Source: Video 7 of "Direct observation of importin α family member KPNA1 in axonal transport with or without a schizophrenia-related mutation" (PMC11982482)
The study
The authors culture dorsal root ganglion (DRG) neurons from postnatal mice, express fluorescently tagged nuclear import factors and motor-related proteins in them, and use live confocal imaging to examine how these proteins behave in axons, including a KPNA1 mutant linked to schizophrenia.

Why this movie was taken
It is a dual-colour recording of one axon stretch expressing two tagged proteins, with no drug treatment mentioned. The top panel shows EGFP-DIC1, an intermediate chain of the motor cytoplasmic dynein; the bottom panel shows mCherry-KPNA1 (full-length, not mutant) in the same field. Both are displayed in greyscale, so brightness reports the amount of tagged protein. Neurons were imaged 2 to 4 days after plating, at 37 °C, at about 3 frames per second. The printed clock (min:sec) runs from 00:00 to 01:17. Scale bar 10 µm. The movie does not mark which end faces the cell body.

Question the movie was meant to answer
How do the DIC1 and KPNA1 signals behave along the axon over time, and how do they relate to each other?

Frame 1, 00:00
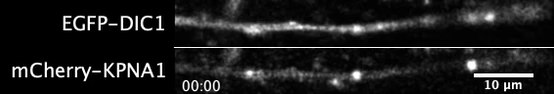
This stretch of sensory axon is a transport corridor. Its microtubules are known to be oriented mostly plus-end outward, so cytoplasmic dynein, a minus-end motor, carries cargo back toward the cell body. DIC1 is an intermediate chain that helps link dynein's motor heavy chains to dynactin and cargo. KPNA1 (importin α5 in human nomenclature) recognises nuclear localisation signals and, with importin β, brings proteins through nuclear pores. In injured axons, dynein is known to carry importin-based signals to the cell body [PMC2718615]. The recording asks whether KPNA1 and DIC1 travel together here.

At the start, DIC1 fills the shaft nearly continuously with brighter spots on top, as expected if a dispersed or slowly moving dynein pool coexists with local clusters. KPNA1 is fainter along the shaft and concentrated in compact puncta, probably many molecules gathered on a carrier or in an assembly. The bright mid-axon punctum coincides with a DIC1 enrichment; the left one lies about 1 µm from the peak of a broad DIC1 patch; the one above the scale bar meets only weaker DIC1, and the bright DIC1 spot just beyond it lacks an equally bright KPNA1 partner. Two fainter puncta lie between the left and mid-axon ones: an inner punctum on the shaft, and another about 1 µm to the side of the DIC1-filled shaft, perhaps in a thin side process. Shared position could reflect binding, a common organelle or a local swelling; one frame shows neither movement nor direction.

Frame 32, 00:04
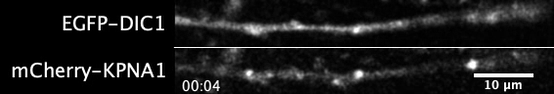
Over these four seconds the KPNA1 assemblies stay almost parked while part of the DIC1 pool appears to move. The KPNA1 puncta near the left end and above the scale bar hold position, so they are probably tethered or paused. The mid-axon punctum creeps about 0.4 µm to the right, far slower than typical fast dynein runs, while the DIC1 enrichment it overlapped stays put. Their overlap therefore loosens slightly, which hints at a shared neighbourhood rather than one rigid complex, though the shift is near the resolution limit.

Just beyond it, a DIC1 spot advances roughly 3 µm rightward, near 0.7 µm/s, without a KPNA1 punctum. That speed fits motor transport, but dynein can also be carried outward as kinesin cargo [PMC4893161], so it does not identify the cell-body side. The bright DIC1 spot beyond the scale-bar punctum dims within the first second with no visible departing spot, so dispersal or a focus change could explain it.

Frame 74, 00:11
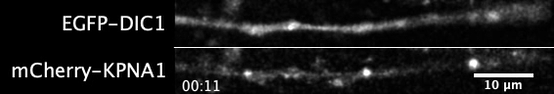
The mid-axon KPNA1 assembly is now moving along the axon in a slow, stepwise way. It barely shifts until about 00:07, advances roughly 0.6 µm by 00:08, then slows again, ending about 1.2 µm to the right. The other bright KPNA1 puncta hold position, so this is not drift of the whole axon. A motor pulling a cargo that is often tethered, or engaged only briefly, would probably behave this way, though passive displacement within the axoplasm remains possible. The DIC1 enrichment beside it does not make the same step: it lags behind at 00:08 to 00:09, then spreads and fades by 00:11, which strengthens the case that the two clusters are not one rigid complex. A few dynein molecules on the assembly could still be hidden in the DIC1-filled shaft.

Farther left, a dynein-containing carrier probably runs along the shaft: a faint DIC1 spot leaves the neighbourhood of the left KPNA1 punctum around 00:05 and moves about 6 µm rightward at near 1 µm/s, reaching a persistent DIC1 cluster, which brightens as it arrives by 00:11. A dim KPNA1 spot moves the same way ahead of it at about half that speed. They converge only at the cluster, so a shared carrier is not shown.

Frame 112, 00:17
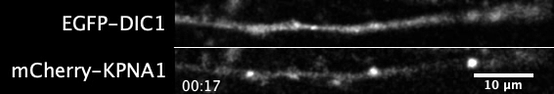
The mid-axon KPNA1 assembly repeats its pause-and-go behaviour: it stays parked until about 00:15, then moves about 1 µm rightward by 00:17, near 0.5 µm/s. That burst approaches motor speed, so intermittent motor engagement now looks likelier than passive creep. The left KPNA1 punctum also shifts rightward by roughly 0.3 µm in the last two seconds, while the one above the scale bar stays anchored. As the burst begins, a DIC1 spot becomes distinct at the mid-axon assembly and advances with it, staying within about 0.3 µm. Unlike the step at 00:08, this fits dynein on the moving carrier, although two seconds in a DIC1-filled shaft is a short test.

The DIC1 spot that reached the persistent cluster passes out of its far side. It advances nearly 2 µm by 00:13, then slows, ending about 4 µm to the right, while the static DIC1 remains behind. No bright KPNA1 punctum accompanies it, so some dynein probably travels on cargo lacking concentrated KPNA1. The shared direction does not reveal whether it is retrograde.

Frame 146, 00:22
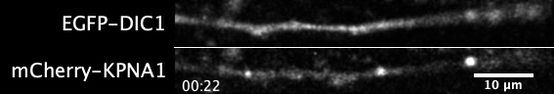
Dynein traffic here clearly runs both ways. The DIC1 spot from the left continues rightward along the shaft, covering about 4 µm at near 0.8 µm/s and closing on the axon's bend. Meanwhile a streak of DIC1 comes the other way from beyond the mid-axon assembly, covering about 9 µm in under five seconds, near 1.8 µm/s, and passing that assembly at 00:21 to 00:22. Both speeds fit microtubule motors. Because dynein is known to ride outward on kinesin as well as walk inward [PMC4893161, PMC10896695], neither direction alone can be called retrograde.

The mid-axon KPNA1 assembly keeps travelling rightward with uneven progress, about 1.3 µm in all. Its average of about 0.25 µm/s is slow for uninterrupted dynein transport, so a motor working against tethers or crowding remains plausible. A modest DIC1 enrichment stays within about 0.3 µm of it through most of this advance. That makes shared transport more credible than the two-second burst did, although a moving local swelling filled with DIC1 would look similar.

The other two bright KPNA1 puncta end 0.2–0.4 µm to the left. The left one thus gives back its earlier shift, suggesting tethered jiggling, while the opposite movement argues against whole-axon drift.

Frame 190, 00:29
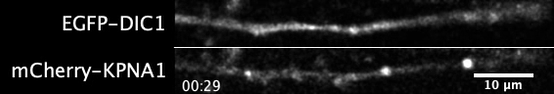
The bend becomes a meeting point for dynein traffic. The rightward and leftward DIC1 spots both reach it at 00:23 to 00:24, and the DIC1 cluster there brightens sharply. From about 00:25 to 00:26 one DIC1 spot leaves on each side: one runs about 6 µm leftward, fast at first and then slower, and the other about 3 µm rightward at near 1 µm/s. Probably the opposing carriers meet, pause and go on, but they cannot be told apart inside the cluster, so reversal or exchange would look the same. Neither outgoing spot has a bright KPNA1 partner.

The mid-axon KPNA1 assembly travels rightward more evenly and slowly, about 0.8 µm at near 0.1 µm/s with no burst. DIC1 remains beside it until about 00:24, then weakens, so any shared carrier may have lost dynein or joined the shaft signal. The KPNA1 assembly above the scale bar creeps roughly 0.5 µm the opposite way, so it is no longer anchored, and the modest DIC1 enrichment there creeps with it. A carrier or swelling holding both proteins fits this; opposing motors or local axoplasm movement could drive it. The left punctum only jiggles.

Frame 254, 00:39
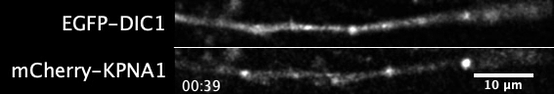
Some KPNA1 moves at fast-transport speed, without visible dynein. At about 00:35 a small KPNA1 spot separates from the inner punctum on the shaft and runs nearly 5 µm rightward by 00:39, at near 1.2 µm/s with a brief slowing around 00:38. From about 00:37 a dimmer one runs the same way just beside the shaft. Such speeds point to microtubule motors, while the missing DIC1 signal fits either a kinesin or too few labelled dyneins to stand out.

The mid-axon KPNA1 assembly advances only about 0.5 µm and nearly stops after 00:35, so motor engagement has probably weakened or tethering strengthened. It also loses roughly a quarter of its signal while the left and scale-bar puncta keep theirs. That argues against uniform bleaching; loss of KPNA1 or local movement in depth could explain it.

The rightward DIC1 spot passes this assembly at 00:32 and goes on about 5 µm beyond, so that close overlap was a crossing, not binding. The leftward DIC1 spot also continues, 9 µm more by 00:39. The DIC1 cluster at the bend stays bright with only faint KPNA1, so dynein also accumulates independently. The left KPNA1 punctum moves leftward about 0.6 µm, mostly after 00:37; the scale-bar punctum hardly moves and keeps its DIC1.

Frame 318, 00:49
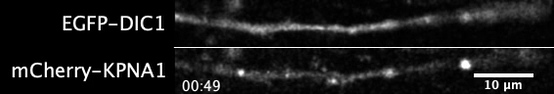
A KPNA1 carrier reverses here. The fast KPNA1 spot on the shaft reaches a point just left of the bend by 00:41, waits about three seconds, then runs back more than 6 µm leftward by 00:49 at near 1.3 µm/s. Out and back at similar speeds along one path fits a cargo with opposing motors, probably kinesin and dynein, and does not fit drifting axoplasm. DIC1 shows no spot following it in either direction, but low-copy dynein could be hidden in the filled shaft. The dimmer KPNA1 spot beside the shaft reaches the off-shaft punctum at about 00:41, and that punctum is brighter by 00:47, as if the two had merged.

The larger assemblies move slowly or not at all. The mid-axon assembly is parked for the full ten seconds within a broad DIC1 enrichment, so its stall near 00:35 has become a lasting pause. The left punctum creeps another 0.6 µm or so leftward, mostly after 00:44, which makes tethered jiggling too narrow a description. The inner punctum sits still until about 00:44, then moves roughly 1.3 µm leftward, near 0.25 µm/s. The scale-bar punctum remains fixed, arguing against whole-axon drift.

The DIC1 cluster at the bend fades in place from about 00:43, probably through dispersal or defocus, while a DIC1 spot beyond the mid-axon assembly moves rightward.

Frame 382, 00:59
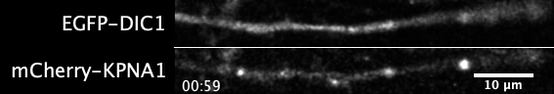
DIC1 and KPNA1 part company most clearly here: two dynein-containing carriers probably run along the axon while the bright KPNA1 assemblies stay parked. Between the mid-axon assembly and the scale-bar punctum, a diffuse DIC1 spot advances about 4 µm rightward from 00:49 to 00:56, near 0.6 µm/s. It then merges with the DIC1 at the scale-bar punctum, where it may have stopped, dispersed or passed through; the KPNA1 there does not follow. On the other side, a compact DIC1 spot leaves the shaft left of the bend at about 00:50 and runs roughly 7 µm rightward at near 0.8 µm/s, arriving at the bend by 00:59. The bend had lost its DIC1 cluster by 00:55 to 00:57, so this arrival restocks it. Steady pace over several micrometres fits microtubule transport better than diffusion, and neither spot carries concentrated KPNA1.

The fast KPNA1 spot returning from the bend reaches the inner punctum at about 00:50 to 00:51. That briefly shifts the combined signal rightward, so it need not mean that the punctum itself reversed; afterwards it moves about 1.2 µm leftward. The left KPNA1 punctum has stopped its leftward creep, and the mid-axon assembly remains stalled within a broad DIC1 enrichment. Dilute KPNA1 on the DIC1 carriers could still escape detection.

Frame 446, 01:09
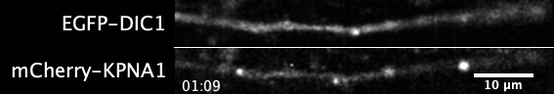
A dynein-containing carrier that ran in from the left now stops at the bend. Its DIC1 spot shifts about 0.8 µm rightward by 01:01, then becomes compact and bright and holds position through 01:09. The site thus holds a delivered carrier, perhaps at an organelle or a microtubule feature; sharper focus or further small arrivals may add to the brightening. Only faint KPNA1 lies there, again showing that dynein can cluster without concentrated KPNA1.

KPNA1 makes another round trip elsewhere. A small spot separates from the inner punctum at about 01:00, runs about 3 µm rightward by 01:03 at near 1 µm/s, and is back by 01:06, leaving the punctum in place. No DIC1 spot follows it. Rapid out-and-back movement from one site would suit opposing motors on a small carrier.

The left, mid-axon and scale-bar KPNA1 assemblies do not travel, beyond small shifts of the scale-bar one that its DIC1 shares. The off-shaft punctum near the bend stays where it is but gains a second lobe about 1 µm to its right from about 01:03, which weakens again by 01:09. Several carriers spreading and regrouping there look likelier than one punctum moving and returning.

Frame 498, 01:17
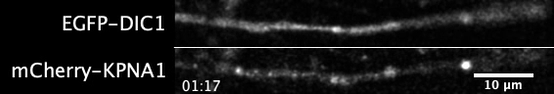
Dynein redistributes between sites in the axon while the bright KPNA1 assemblies remain parked. The DIC1 cluster at the bend holds until about 01:12, then fades. From about 01:13 a DIC1 spot runs nearly 4 µm rightward along the shaft at near 1 µm/s, and a compact new cluster has formed where it stops by 01:16, about 4 µm left of the bend. Some DIC1 also seems to leave the bend leftward at 01:14 to 01:15 and reach the same place, which would make this another meeting of opposing carriers, but that crossing is faint. Delivery therefore explains at least part of the new cluster; defocus could contribute to the fading.

The new cluster lies on the shaft. The off-shaft KPNA1 punctum beside it is dimmer and more spread, but sits nearly 1 µm away, so a shared retention site is not shown. The inner KPNA1 punctum meanwhile moves about 1.7 µm leftward after 01:11, near 0.3 µm/s, without a DIC1 partner. The scale-bar punctum differs: KPNA1 and its modest DIC1 enrichment both shift about 0.4 µm rightward after 01:11 while the left punctum does not, hinting at a common structure.

Overall, the proteins overlap on some slow assemblies, but fast co-transport is not shown; without a marked cell-body end, retrograde transport of KPNA1 remains unproven here.

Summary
Axonal transport depends on motors moving cargo along microtubules, with pauses and tethering. Here DIC1, part of dynein, fills the shaft, and on top of it discrete DIC1 spots run in both directions at about 0.6–1.8 µm/s, some for more than 10 µm. Several stop at or pass through the bend, where a DIC1 cluster builds and fades as they arrive and leave, including at 00:23–00:26 and from 00:59 to 01:12.

KPNA1 concentrates in a few longer-lived assemblies that move slowly. The mid-axon one moves rightward in bursts, nearly 3 µm by 00:17 and 5 µm by 00:29, then stalls after 00:35 and dims. The left punctum creeps nearly 2 µm leftward over the movie. The scale-bar punctum drifts just over 1 µm leftward by 00:57, then partly returns. These differing movements argue against whole-axon drift. Small KPNA1 spots are faster: one runs about 7 µm rightward from 00:35, pauses near the bend, and runs back from 00:44, at near 1.2–1.4 µm/s.

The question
The movie answers partly. The two proteins share some slow structures but not, visibly, the fast ones. At the scale-bar punctum a modest DIC1 enrichment follows KPNA1 throughout the movie, including small back-and-forth shifts. The mid-axon assembly overlaps DIC1 at 00:00, steps away from it at 00:08, then advances with a DIC1 spot beside it from about 00:15 to 00:24. The left KPNA1 punctum has little DIC1 of its own for most of the movie, so KPNA1 signal leaking into the DIC1 panel is unlikely to explain the overlaps, though the scale-bar KPNA1 is saturated. Shared carriers, binding or a common swelling could. By contrast, fast DIC1 spots lack concentrated KPNA1, and fast KPNA1 spots lack visible DIC1. In the paper's other recordings, free mCherry fills an axon smoothly, so KPNA1 puncta are not simply axon volume, and puncta in an axon treated with the dynein inhibitor ciliobrevin D mostly stay put, so dynein may still matter. The unmarked cell-body end leaves retrograde direction unresolved, and sparse dynein may be hidden in the filled shaft.

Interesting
1. Opposing DIC1 spots meet at the bend at 00:23 and spots leave both ways by 00:26; later another runs in and parks for over ten seconds. The site may hold an organelle or a microtubule feature that stops carriers. Confidence is high for arrivals and stops and low for cause. Microtubule, lysosome and mitochondrial markers with z-stacks would test it.

2. The mid-axon KPNA1 assembly loses roughly a quarter to a third of its signal from about 00:30 to 00:45, as it slows and stalls, while the left and scale-bar puncta keep theirs. It may be a cluster of carriers or molecules that loosens once transport stops. Confidence is moderate for the loss and low for the cause, since local defocus could contribute. Volumetric imaging and photobleaching recovery would separate exchange from defocus.

3. A small KPNA1 spot runs out from the inner punctum and back again at similar speed at 00:35–00:50, and a shorter round trip follows at 01:00–01:06. Kinesin and dynein may share these carriers and alternate. Confidence is high for the movement and low for the motors. Axons of known polarity, acute dynein or kinesin inhibition, and sparse DIC1 labelling would test this.

